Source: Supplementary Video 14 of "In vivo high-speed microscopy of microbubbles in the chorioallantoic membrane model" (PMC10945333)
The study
The authors inject Definity lipid-shelled microbubbles into veins of the chorioallantoic membrane (CAM) of living duck embryos grown outside the shell (days 11-13 of incubation), apply one ultrasound pulse, and film the bubbles and vessels at high speed while recording acoustic emissions.

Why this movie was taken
Most recordings were focused on deeper arterioles and venules; here the focus was deliberately placed on the superficial capillary bed. Treatment is a single 5 ms pulse at about 1 MHz, 2 MPa peak negative pressure. Single panel, transmitted brightfield, 40x water-immersion objective, no fluorescent label; red blood cells are seen by their natural contrast. A stimulated bubble, where visible, would look like a circle with a dark rim. Filmed at 10,000 frames/s (0.1 ms apart, 2 µs shutter); the printed clock runs from -7.0 to +24.8 ms. Time zero is probably the start of the pulse, but this is not stated. No scale bar is printed.

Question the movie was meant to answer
What, if anything, happens to the capillaries, the blood cells and their flow during and after the pulse, and where?

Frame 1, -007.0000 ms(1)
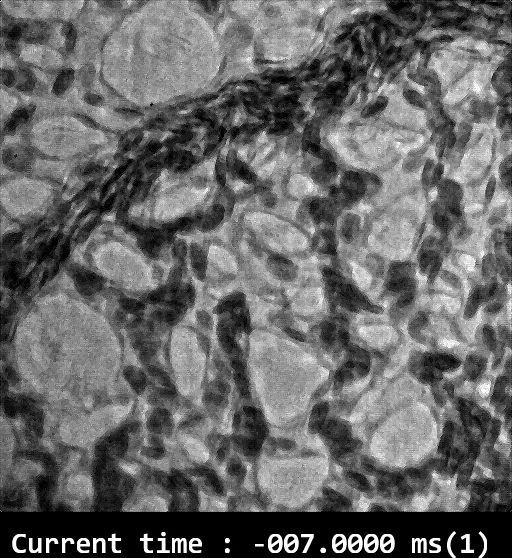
This is the respiratory surface of a duck embryo: the superficial capillary plexus of the chorioallantoic membrane, where blood runs in a thin mesh beneath the chorionic epithelium and exchanges gas with the air. Bird red cells are oval and nucleated, and their haemoglobin provides the contrast here, so the vessels are outlined by their contents. Cells lie singly or in short files and clumps in the narrow channels, and these wind around pale, rounded areas that are probably cell-free tissue islands between the capillaries. A wider vessel crosses the bed, densely packed with cells stretched and aligned along its axis, as expected under shear. Smaller channels appear to meet it along one side, but a still frame cannot show whether it feeds or drains them.

The experiment asks whether a 5 ms ultrasound pulse, acting through lipid-shelled bubbles carried in this blood, disturbs the capillaries, the cells or their flow. Driven bubbles expand and collapse, and can push on walls and stir nearby fluid. Seven milliseconds before clock zero, the bed looks intact: cells are confined to channels, and no dark-rimmed bubble is evident. Resting bubbles, only a few micrometres wide, could be present but unseen. Flow cannot be judged yet.

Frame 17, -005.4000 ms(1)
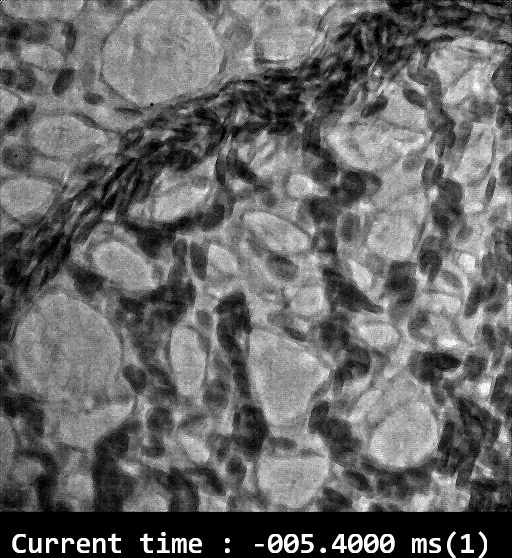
The capillary bed is still in its untreated state, and its red cells make no clear progress over these 1.6 ms. Individual cells in the narrow channels, including the isolated one wedged beside the large pale island, keep their position and outline. The islands also keep their shape, so neither the tissue nor the channel walls are visibly being pushed.

This does not mean the blood has stopped. Capillary red cells in other tissues typically travel at a fraction of a millimetre to about a millimetre per second, so they would cover roughly a micrometre or less here, a small part of one cell's length. In the wider vessel the packed cells do move, by about 2 µm if cells are 12 µm long. They run away from the end nearest the large lower-left island, at roughly 0.6 mm/s.

This is a useful baseline: a cell jumping by its own length within a millisecond or two after the pulse, or a change in the vessel's direction, would be hard to attribute to ordinary flow.

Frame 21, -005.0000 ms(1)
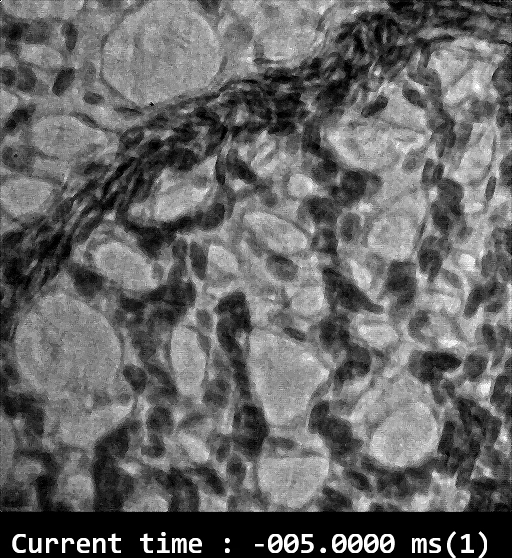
The capillary bed is still at rest: over these 0.4 ms, no red cell advances along its channel or changes shape beyond the flicker between neighbouring frames. The files and clumps of cells between the pale islands stay in register, including the pointed cluster wedged in a branch and the paired cells beside the adjoining file. The islands keep their outlines, and no dark-rimmed bubble appears. At ordinary capillary speeds, cells would move well under a micrometre in this time, so this neither shows nor rules out flow.

In the last frame the bright gaps between cells look duller and grainier, but cells and walls do not shift with them, so I attribute this to image quality rather than to the tissue. The clock now stands exactly one pulse length before zero. If zero marked the pulse's end rather than its start, displacement should begin about now; none is evident yet, though a single frame at that moment cannot decide it.

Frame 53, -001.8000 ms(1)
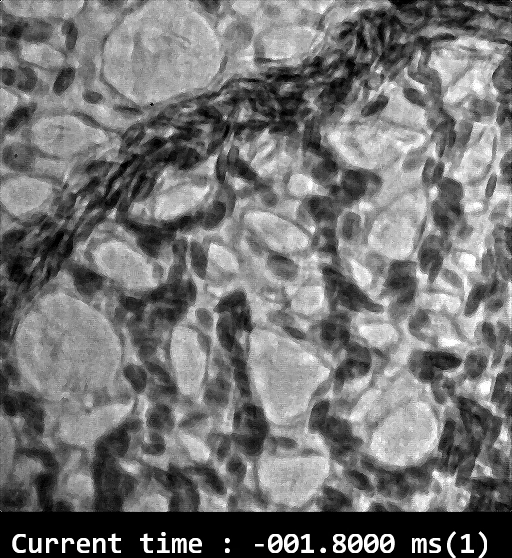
The capillary plexus is still undisturbed, and the longer interval now tells us something about its flow. Over 3.2 ms, the isolated cells beside the pale islands, the paired cells in the narrow file and the pointed cluster in its branch make no clear advance. If these red cells are about 12 µm long, as is typical for birds, flow at 1 mm/s would have carried them roughly a quarter of a cell length, which should be visible. The cells I can follow are therefore moving well below that speed, or are briefly stalled.

In the wider vessel the packed cells keep running away from the end nearest the large lower-left island, by about a sixth of a cell length, or roughly 0.6 mm/s. The islands and channel walls hold their outlines, and no dark-rimmed bubble appears. If the pulse ended at zero, most of it would already have passed, so this stillness favours a later start, although a pulse with no responsive bubble here could look the same.

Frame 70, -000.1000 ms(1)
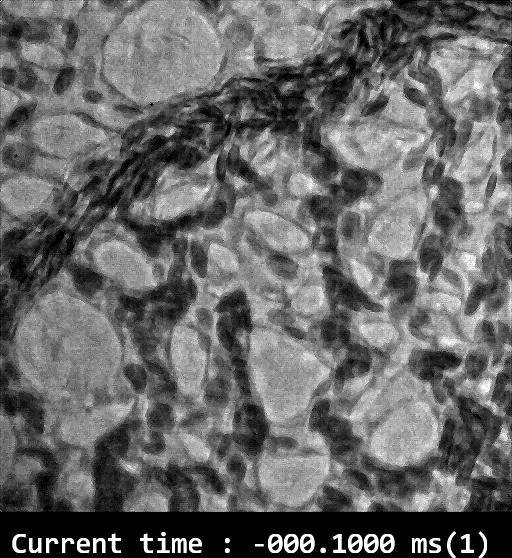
The capillary bed reaches the last 0.1 ms before clock zero with its architecture and blood cells undisturbed. Over these 1.7 ms, the two separate red cells beneath the wider vessel, the short file beside them and the pointed cluster farther into the plexus all hold their positions and outlines. The islands are neither indented nor displaced, and no dark-rimmed bubble is evident.

Taken together, the nearly 7 ms before zero reveal a slow baseline flow. Relative to the islands, cells in the column beside the large lower-left island creep toward the wider vessel by less than a tenth of a cell length, roughly 0.15 mm/s, while the pointed cluster shows no net advance. The wider vessel runs steadily at about 0.6 mm/s, away from its end nearest that island. Capillaries moving toward it suggest that it is a small venule collecting their blood.

A pulse ending at zero would be almost over by now, so the continued stillness fits a start near zero better, without proving it.

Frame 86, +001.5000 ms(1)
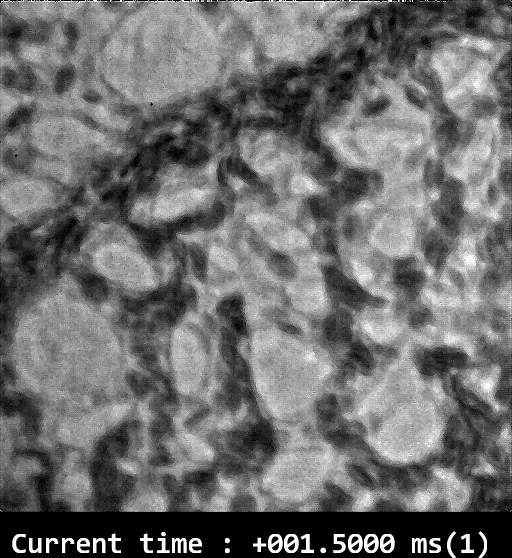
A bubble activates inside the capillary bed at clock zero. In one 0.1 ms step a dark, soft-edged mass about four cell lengths wide fills the cross-channel between the large angular island and the small island below it. It then lies over the lower-right island at +0.1 and +0.2 ms, is a round dark disc beyond it at +0.3 ms, and fades at the edge of the field by +0.4 ms. Its path crosses tissue, not channels, at about 0.3 m/s, so the bubble, or a succession of bubbles, probably left the capillary. In brain slices, driven bubbles penetrate vessel walls and move through tissue (PMC11798480).

The small island is reshaped at +0.1 ms, the lower-right island becomes more pointed, and cells in the neighbouring channels are rearranged. Blood in the wider vessel surges in its original direction at 3-4 mm/s, then slows. By +1.5 ms cells in the left-hand columns move away from that vessel, against their earlier creep.

The whole bed blurs at the same instant, probably from tissue displacement or light bending by the sound. This abrupt onset favours zero as the pulse start.

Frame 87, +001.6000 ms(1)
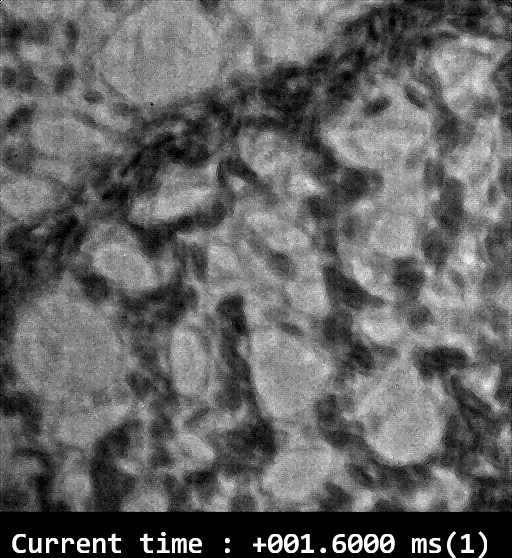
The capillary bed makes no resolvable change over this 0.1 ms. The pale island in the lower right part of the plexus keeps its pointed outline, and the cells along its margin, the dark pair at its tip and the loosened strands beside it stay where they were. The slight dulling of detail inside the island is no larger than the grain that changes across the whole field. No new bubble appears.

The reversed flow in the left-hand columns could well be continuing, since at 1-2 mm/s it would carry a cell only 0.1-0.2 µm. If zero is the pulse start, ultrasound is still on and about 100 pressure cycles passed between these frames, yet no bubble is now driven visibly within the field. The reshaped islands therefore probably record strain left by the bubble's passage, although a sustained acoustic push, or blur, could look the same. Recoil after about +5 ms would favour the sustained push, although slow viscoelastic recovery could blur that test.

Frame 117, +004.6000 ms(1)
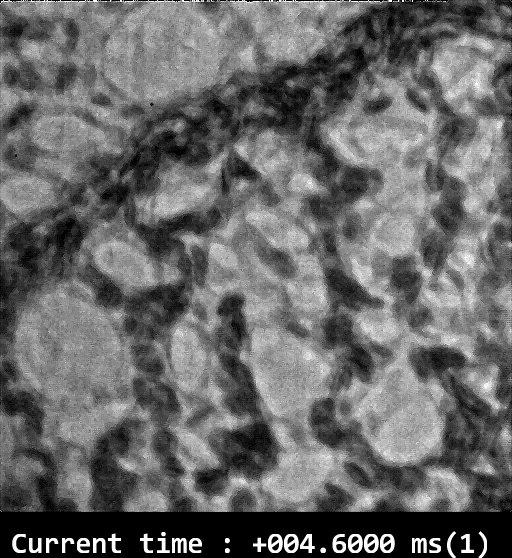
Blood in the capillary bed is now running backward and piling up where the bubble activated. Over these 3 ms, cells in the left-hand columns slide about a third to half of their length away from the wider vessel, at roughly 1.5 mm/s, against their creep before the pulse. Cells in the cross-channel beneath the angular island move the opposite way along that channel, so both streams converge on the junction at its end. There the dense clump more than doubles in area. Inflow from several sides with no visible outlet suggests that blood is collecting outside a damaged wall, although cells stacking in a widened or blocked lumen could look similar.

The wider vessel's forward surge dies away, halts near +3 ms and turns into slow flow toward the end nearest the large lower-left island. A local pressure drop at a breach would draw blood back from a venule in this way.

Detail returns slightly from about +3 ms but stays well short of its earlier sharpness. The right-hand files move least, and no bubble is in view.

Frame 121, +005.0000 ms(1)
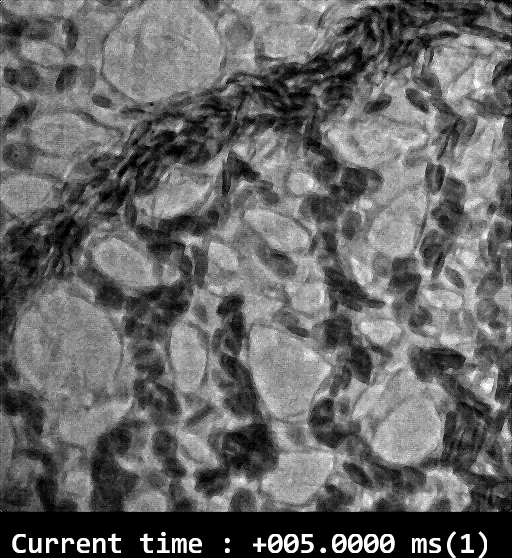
The capillary bed reappears in sharp detail in a single 0.1 ms step, between +4.9 and +5.0 ms, just as a 5 ms pulse that began at zero would end. This strongly supports zero as the pulse start. Packed cells in the wider vessel, oval cells in the capillaries and thin island margins all become distinct together, while most keep their lateral positions.

Soft tissue can recoil quickly over short distances, but such simultaneous sharpening suggests that pressure-driven light bending or vibration of the optical path caused much of the blur. I therefore read the whole-field blur, and its partial easing since +3 ms, less confidently as tissue displacement and relaxation.

The lower-right island now shows a rounded margin within a paler area that still tapers, so its pointed outline may have been partly blur. The small island below the angular one, however, keeps the slanted side it gained at the pulse, so that deformation is real. The junction beside it proves to be a dense pile of overlapping red cells, about two and a half times its size before the pulse. The cells look whole; whether they lie inside or outside the wall cannot be resolved. No bubble is visible.

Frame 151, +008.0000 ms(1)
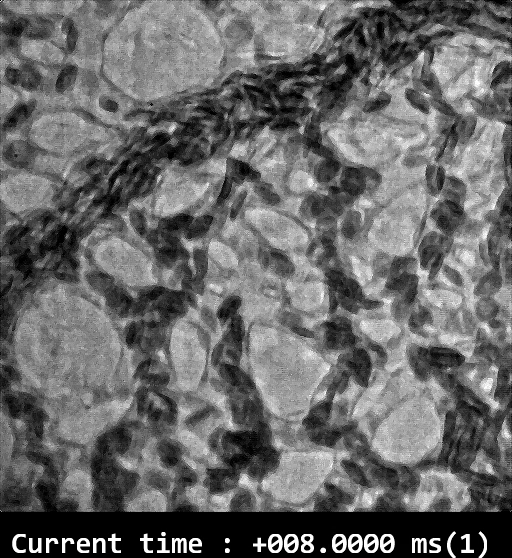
With the pulse over, the reversed flow persists. In the channel beside the large lower-left island, cells slide away from the wider vessel by roughly a third of their length, and a gap opens in the file by about +6.5 ms. The pointed cluster also unfolds into separate cells. The islands stay nearly in place, so the cells are sliding relative to the tissue. With 12 µm cells this is about 1.5 mm/s, about ten times the creep before the pulse and in the opposite direction.

The wider vessel now runs steadily back toward the end nearest that island, at a little over 1 mm/s, twice its earlier speed. A venule flowing backward into its capillaries, toward a dense pile of cells at the bubble site, fits a breach that has become the lowest-pressure outlet. Upstream narrowing or redistributed pressure could contribute.

The response is patchy: the paired cells beneath the vessel and the rod-like cell between islands move less, while one cell beyond the vessel turns and edges toward it. Individual cells look whole, and no bubble is visible.

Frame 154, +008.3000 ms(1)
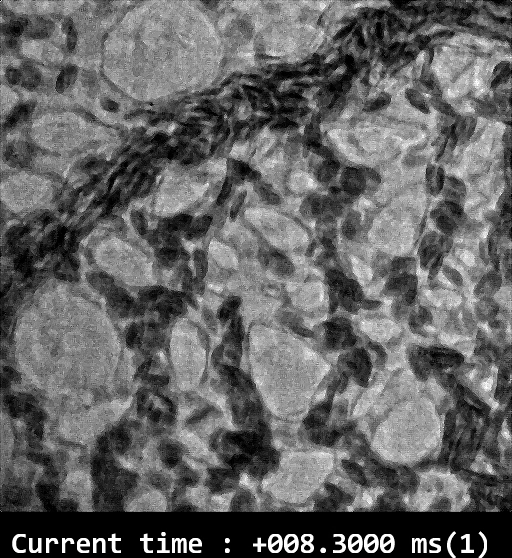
The capillary bed makes no visible change over these 0.3 ms. Red cells in the channels below the wider vessel keep their places and shapes, including the slit-like pair in the right-hand file, the stacked cells just below it and the cluster with a pointed end near the centre of the plexus. The duller contrast in the last frame affects the whole field and does not move cells or walls.

This does not mean the reversed flow has stopped: at about 1.5 mm/s a cell would travel less than 0.5 µm, a few hundredths of its probable length. The stillness does argue against a fast jet or abrupt tissue recoil here, because movement at several millimetres per second would probably show. About 3.3 ms after the presumed end of the pulse, any remaining adjustment is therefore slow, whether it comes from blood pressure or tissue viscoelasticity. The dense pile of cells at the bubble site does not visibly grow in this short time, and no bubble is in view.

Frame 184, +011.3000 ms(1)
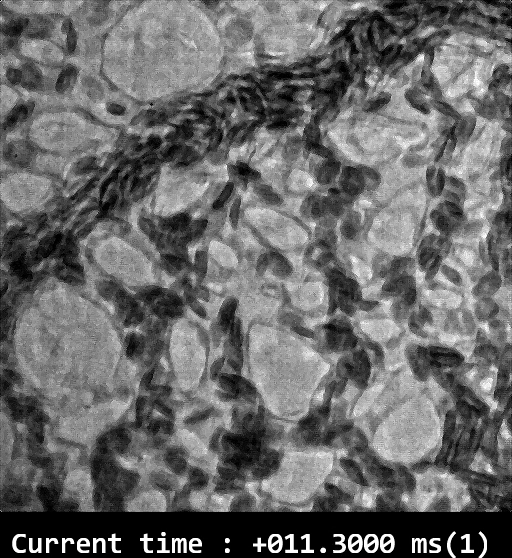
Reversed flow continues through the capillary bed, and cells are separating from one another as they move. In the file beside the large lower-left island, red cells keep sliding away from the wider vessel by about a third of their length. In the next column, the packed cells below its bent shoulder drift the same way, leaving the stretch behind them thinner. Just below the wider vessel, a strand resolves into two cells with a gap, the lower one sliding farther from the vessel. The shifts build up gradually and the islands stay nearly in place, which favours pressure-driven flow, still around 1.5 mm/s, over tissue recoil or a jet.

The wider vessel still runs back toward its end nearest that island and now feeds these channels, the opposite of its probable draining role before the pulse. Cells also advance into the cross-channel from its far end and begin to fill it, so streams meet at the dense pile from more than one side. The rod-like cell and much of the right-hand file move far less. No bubble is visible.

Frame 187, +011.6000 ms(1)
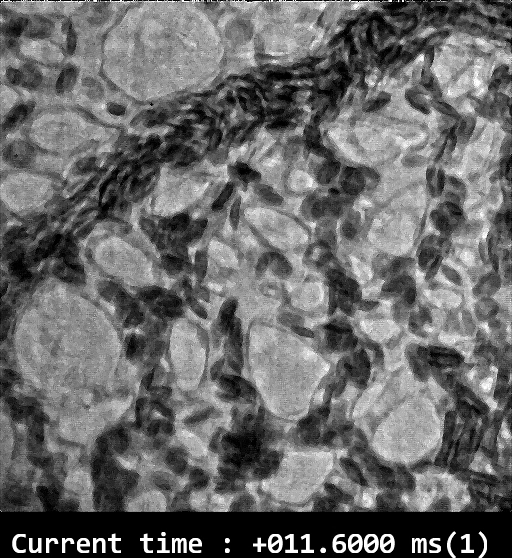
The capillary bed shows no resolvable change over these 0.3 ms. In the right-hand part of the plexus, the slit-like pair of red cells, the stacked cells below it and the rounded cells clustered in the neighbouring channel keep their positions, outlines and spacing. The two cells just below the wider vessel also stay put, and the thin margins of the islands do not bend. The slightly darker contrast in the last frame affects the whole field and moves neither cells nor walls.

The reversed flow could still be continuing, since at about 1.5 mm/s it would carry a cell less than 0.5 µm. What this interval argues against is any sudden late event, such as a jet, a wall snapping back or a cell bursting, some 6.5 ms after the pulse probably ended. The dense pile at the bubble site holds its form, and no bubble is visible.

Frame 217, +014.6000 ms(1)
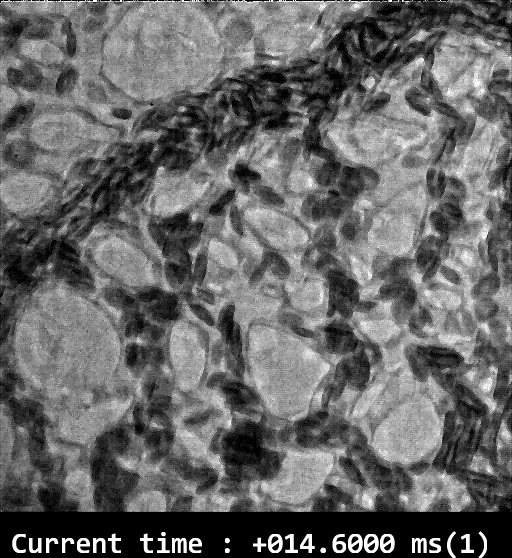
Red cells keep flowing backward through the left-hand part of the capillary bed. The dark cell beside the large lower-left island slides away from the wider vessel by roughly a third of its length, and the looped cells ahead of it travel the same way. In the next channel the pointed cluster thins into slender, separate cells, while nearer the vessel one cell emerges distinctly from the packed column. These are gradual shifts past stationary islands, at about 1-1.5 mm/s if cells are 12 µm long.

The cross-channel beneath the angular island fills markedly with packed cells arriving from its far end, against the dense pile at the junction. Almost 10 ms after the pulse probably ended, viscoelastic recoil should be fading, so sustained convergence favours a blood-pressure gradient toward a leak or sink there.

The small cell beyond the wider vessel still approaches it, in broadly the same direction as the cells departing on the other side. Some capillary flow may therefore pass over the vessel rather than arise from it. The right-hand file and the rod-like cell move little. No bubble is visible.

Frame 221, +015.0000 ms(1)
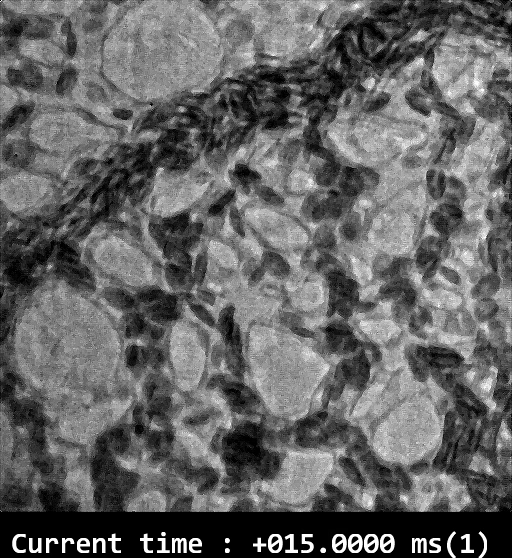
The capillary bed shows no resolvable change over these 0.4 ms. In the right-hand plexus, the slit-like pair of red cells, the stacked cells below it and the angled file near the wider vessel keep their positions and spacing, and the neighbouring island margins do not bend. The duller last frame affects the whole field without displacing cells.

The reversed flow in the left-hand channels may well continue, since 1-1.5 mm/s would carry a cell only 0.4-0.6 µm, less than a tenth of its probable length. The interval does argue against a late jet or recoil about 10 ms after the pulse probably ended. The right-hand file's stillness simply extends its very slow motion, so flow remains patchy.

The darkest body in the channel beside the large lower-left island is an elongated oval that persists from frame to frame. It is therefore a densely absorbing red cell, perhaps seen edge-on or overlapping another, rather than a bubble. The dense pile at the junction stays in place.

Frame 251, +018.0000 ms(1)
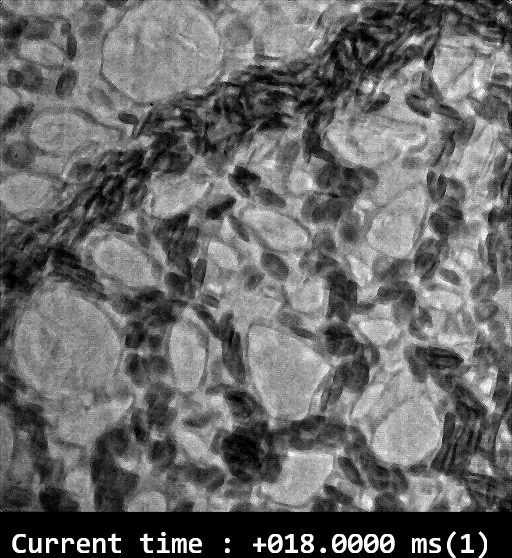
Reversed flow persists through the left-hand capillaries, at about 1-1.5 mm/s by the assumed cell length, and now draws some packed cells apart. In the file beside the large lower-left island, red cells slide about a third of their length farther from the wider vessel and resolve into separate pairs. The packed column in the next channel narrows as its leading cell moves ahead. Slender cells also become distinct between this column and the vessel. They probably come from the vessel, which still runs backward, but could have come into focus from another depth.

The cross-channel beneath the angular island is now packed nearly from end to end, and its cells press toward the dense pile at the junction more slowly than before. Such filling is expected if blood enters a site faster than it can leave.

Motion elsewhere is spreading, or becoming easier to see: the nearly still rod-like cell tilts, its slender neighbour slides between islands, and two touching cells farther in separate. The right-hand file moves least, so resistance or driving pressure probably differs between paths. No bubble is visible.

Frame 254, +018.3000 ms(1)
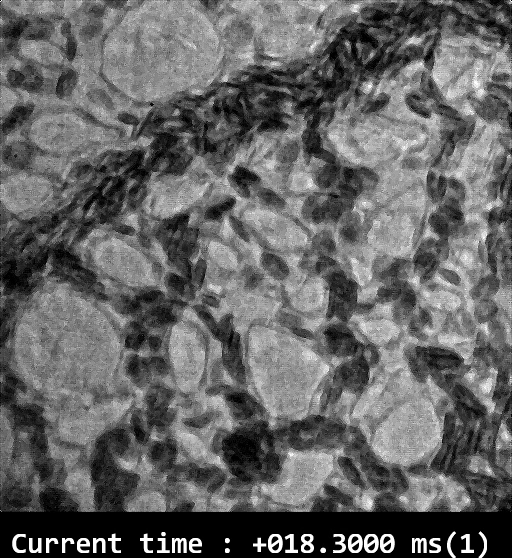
The capillary bed makes no resolvable change over these 0.3 ms. In the right-hand plexus, the slit-like pair of red cells, the stacked cells below them and the dark, blocky group in the neighbouring channel keep their positions and spacing, and the island margins between them do not bend. The duller last frame affects the whole field without moving cells or walls.

At 1-1.5 mm/s, cells in the left-hand channels would advance only 0.3-0.5 µm, so their reversed flow could well be continuing unseen. The interval does argue against any abrupt jet, recoil or cell rupture here, about 13 ms after the pulse probably ended. One rounded cell beside the right-hand island keeps its smooth outline and darker centre, probably its nucleus seen face-on, which fits an intact red cell, though brightfield cannot exclude subtle membrane damage. The packed cross-channel and the dense pile at its end are unchanged, and no bubble is visible.

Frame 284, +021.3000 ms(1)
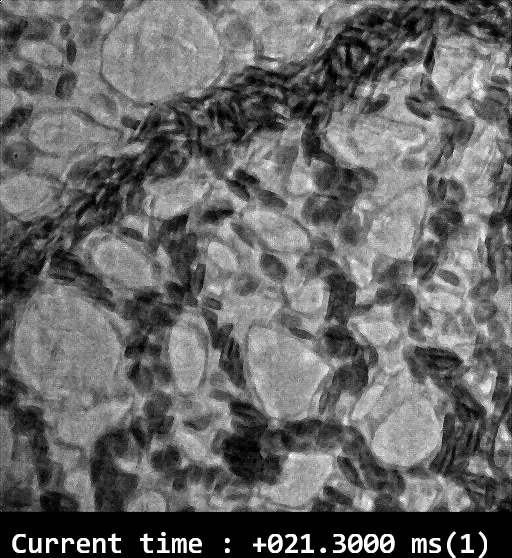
Blood keeps flowing backward through the left-hand capillaries about 16 ms after the pulse probably ended, though it is beginning to slow. The paired red cells beside the large lower-left island slide about a quarter to a third of their length farther from the wider vessel, now roughly 1-1.3 mm/s by the assumed cell size, and motion is slower nearest the dense pile. The packed column in the next channel advances too, thinning at its trailing end. Along the island's upper margin, slender cells lengthen into a file extending from the vessel, which fits a venule now feeding this branch in reverse, although overlap in depth remains possible. The cross-channel stays full and its cells barely advance, as expected where converging streams meet resistance.

Just below the vessel, one dark profile gradually separates into two slender cells. They were probably overlapping and are now being drawn apart; both keep smooth outlines, which argues against rupture. The rod-like cell continues to turn and slide between islands, so flow there is sustained.

The right-hand file moves far less. Rounded profiles within the wider vessel are probably red cells seen face-on rather than bubbles.

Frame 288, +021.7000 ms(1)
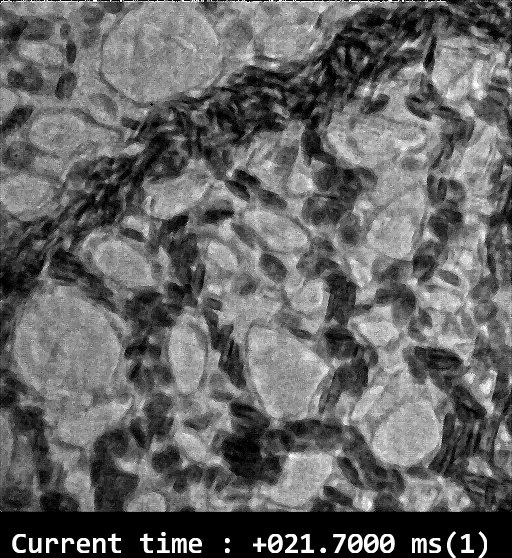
The capillary bed makes no resolvable change over these 0.4 ms. In the right-hand plexus, the slit-like pair of red cells, the stacked cells below it and the rounded cell with a darker centre keep their positions and smooth outlines, and the neighbouring island margins do not bend. The harsher contrast in the last frame affects the whole field without moving cells or walls. At about 1 mm/s, cells in the left-hand channels would advance only 0.4 µm, so their flow may continue unseen.

In the wider vessel, a rounded profile among the packed cells stays recognisable in nearly the same place. That fits the slow reversed flow there, a little over 1 mm/s, which would carry it only about 0.5 µm; faster layers could lie above or below.

Nearly 17 ms after the pulse probably ended, I see no abrupt jet or recoil. The dense pile at the bubble site and the packed cross-channel persist, and no bubble is visible.

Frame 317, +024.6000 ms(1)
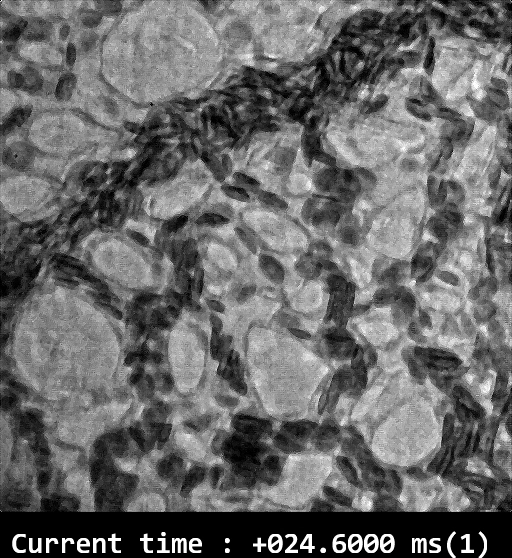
Blood is still flowing backward through the left-hand capillaries nearly 20 ms after the pulse probably ended, but more slowly. The paired red cells beside the large lower-left island slide about a quarter of their length farther from the wider vessel, roughly 1 mm/s by the assumed cell size, compared with about 1.5 mm/s just after the pulse. In the next channel, tilted cells stacked like steps move the same way. The file along the island's upper margin also lengthens away from the vessel. Cells packed in the cross-channel now barely advance against the dense pile at the junction.

Within the vessel, a whorl of curved cells drifts toward the end nearest that island by about a quarter to a third of a cell length. The venule is therefore still running backward at a little over 1 mm/s, opposite to its direction before the pulse.

The right-hand file moves least. The lasting response is reversed flow converging on the site where the bubble activated. Its onset within about a millisecond of the pulse makes ultrasound-driven bubble activity the likely cause, and a leak there the likely sink, though the wall itself is unresolved.

